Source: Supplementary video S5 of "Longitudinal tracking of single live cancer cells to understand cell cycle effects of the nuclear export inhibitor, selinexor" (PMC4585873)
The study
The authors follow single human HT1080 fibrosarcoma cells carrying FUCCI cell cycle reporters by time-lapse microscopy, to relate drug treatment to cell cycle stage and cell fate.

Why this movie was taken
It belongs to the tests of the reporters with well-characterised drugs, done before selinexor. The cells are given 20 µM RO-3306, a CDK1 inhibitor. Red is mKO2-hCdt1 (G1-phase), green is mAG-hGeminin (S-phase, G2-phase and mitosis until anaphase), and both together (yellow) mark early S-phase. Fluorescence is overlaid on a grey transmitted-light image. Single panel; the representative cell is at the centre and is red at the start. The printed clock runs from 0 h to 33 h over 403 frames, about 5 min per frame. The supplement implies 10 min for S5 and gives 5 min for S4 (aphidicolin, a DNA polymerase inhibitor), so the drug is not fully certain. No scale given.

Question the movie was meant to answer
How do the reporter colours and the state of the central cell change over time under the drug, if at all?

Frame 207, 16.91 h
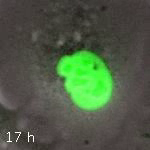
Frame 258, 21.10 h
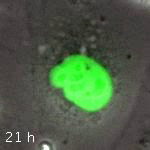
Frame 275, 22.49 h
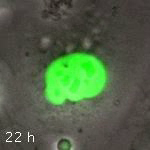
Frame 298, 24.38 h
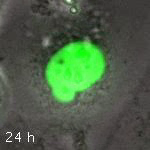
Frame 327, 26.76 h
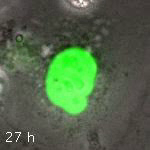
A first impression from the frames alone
The late 'second dent' appears to be an old furrow fixed to the nucleus, present before that face met the organelle cluster. Notes 16-18 treat the second dent as forming at about 29-31 h, where the border faces the organelle cluster. In the contact sheets a shallow concavity already sits beside the notch at about 16.9-18.8 h. It can be followed as the nucleus turns: at 19.78-20.69 h, beside the notch at 22.49-22.57 h, on the flank at 25.45-26.35 h, then at 29.22, 30.13, 32.01 and 33.00 h. By eye its distance from the notch stays similar, and for hours that face pointed away from the cluster. Organelle crowding therefore probably did not create it. A nucleus-fixed weak line or attachment, such as a lamina-poor strip or a chromatin or nucleolar tether, is my inference. Two adjacent furrows would make the nucleus progressively scalloped on one face only, while the opposite face stays smooth.

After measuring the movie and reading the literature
Dents in a nucleus rotate with it
In one drug-arrested cancer cell, a shallow dent thought to appear late in the movie had been on the nucleus for most of it, holding its place beside a sharp notch while the nucleus turned through more than a full circle.

The tests that would show what this furrow is made of (lamin or membrane labels, 3-D imaging, filming from birth) cannot be run here. What follows is one nucleus, in one movie.

A nucleus in an arrested HT1080 cell slowly turns like a plate. The first reader noticed that a shallow 'second dent', thought to form late where the nucleus meets a heap of organelles, may be an old furrow carried round with the nucleus. The pixels support that.

I traced the outline in 403 frames and registered the nucleus by its nucleolar pattern. The outline shows three vertical stripes: the sharp notch, the dent about 45-48 degrees from it, and a third concavity across the lobe. A central circular patch, blind to the outline, gives the same rotation, 390 degrees by frame 401. The dent scatters by 4.9 degrees in the nucleus's own frame and 110 degrees in the laboratory frame. Its arc distance from the notch stays near one tenth of the perimeter while outline area grows 1.7-fold. It is under a pixel deep, but in 261 frames where it points away from the organelles it is concave in 98.9%, against 17.6% on the opposite face.

The dent is earlier than proposed: visible at frame 30 and measured cleanly from frame 75, not 207. Before that the control face is also disturbed, and frames 1-10 show nothing beyond control.

Does organelle pressure deepen it? Binned depth falls with distance from the cluster (rho -0.68), but the deepest window lies at 89 degrees offset and near and far depths overlap. I do not keep that claim. Early sculpting remains possible, since that face lies against the dense cluster at frames 7-20.

The likeliest account is a lobed cancer nucleus whose folds were set early and not erased by a mitosis. A weak lamina line or tether is a guess. Persistence is not general: 0 of 5 other movies repeat it. In the aphidicolin cell a concavity smooths from about 3 to 0.1 pixels, although depth readings rise again at the very end; in the untreated cell the concavity lies on the organelle side.

The parts of the paper I opened treat this movie as colour and arrest only; Figs 2-5 were not opened. Methods give 10 minutes per frame and Fig. 1f runs to about 67 h, so the 33 h clock may be half the true time. Persistent folds and lobulated cancer nuclei are known; only the position map through rotation may be new. It is a sound correction of modest interest.

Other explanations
1. Late organelle indentation as sole cause: under 5%. The dent is present for hours at about 95-154 deg from the estimated cluster direction.
2. Organelle load modulating its depth: about 35% (lowered). Binned rho -0.68 is for it; the deepest window at 89 deg offset, 0.63 px at 95 deg, and overlapping near/far depths are against it. Dark granules can also dent a luminance outline.
3. Early indentation by the organelle cluster in G1, then retained: about 35%, compatible with the best explanation. That face lies against the dense cluster at frames 7-20. Against: S4's concavity is not retained.
4. Lobes set at post-mitotic nuclear assembly: about 40%; the birth is not filmed.
5. Lamina-poor strip or chromatin/nucleolar tether (first reader): about 15%, untested.
6. A cytoskeletal bundle turning with the nucleus, such as vimentin: about 10%, untested.
7. Segmentation, saturation or compression artefact as the whole explanation: under 3%, because an artefact would not follow the nucleolar pattern; it does limit depth and early-frame values.
(3-6 overlap and need not sum to 100%.)

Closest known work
Nearest opened: PMC10308086 (passages). Excess lamina area is stored in folds, wrinkles and undulations, and it cites Tocco 2018 that removing cytoskeletal force does not round nuclei. Same: nuclear shape irregularity that outlasts the force. Differs: a model with fibroblast images; no furrow position followed through rotation in the passages read.
PMC11647624 (passages opened): crumpled and lobulated MDA-MB-231 nuclei with several concavities; vimentin lies at the concave side; actin and microtubule drugs do not restore shape. Same: several concavities on one cancer nucleus. Differs: stained cells, no position tracking in the passages read.
Abstract only, not opened: PMC4350100 (lobulation from faulty nuclear reassembly); PMC5527285 (actomyosin-driven dysmorphia); PMC13378562 (hyperwrinkled lamina in giant cancer cells); PMC13650492 (wrinkles in epithelial nuclei).
Left as new: only the tracking of furrow position in the nuclear frame through more than one turn, in one nucleus. Six title-and-abstract searches did not find it; that is a limited search.

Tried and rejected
Chroma-based outline: curvature minima recurred at repeated pixel coordinates (for example 53, 62, 81, 96), a sign of compression blocks, so luminance was used. A control-face concavity at frames 45-66 was attributed to shading and nearby dark granules but not proved to be so; early depths are not relied on. Opposite rotation sign and no rotation give no fixed concavity. S1 and S3 kymographs were too noisy. The claim that the dent deepens when turned toward the organelles was tested and is inconsistent, so it is not kept as a finding. Cluster direction is a texture mean with resultant length 0.3-0.7, so offsets are coarse. Onset before frame 10 cannot be fixed: dim nucleus and tilted lobe.

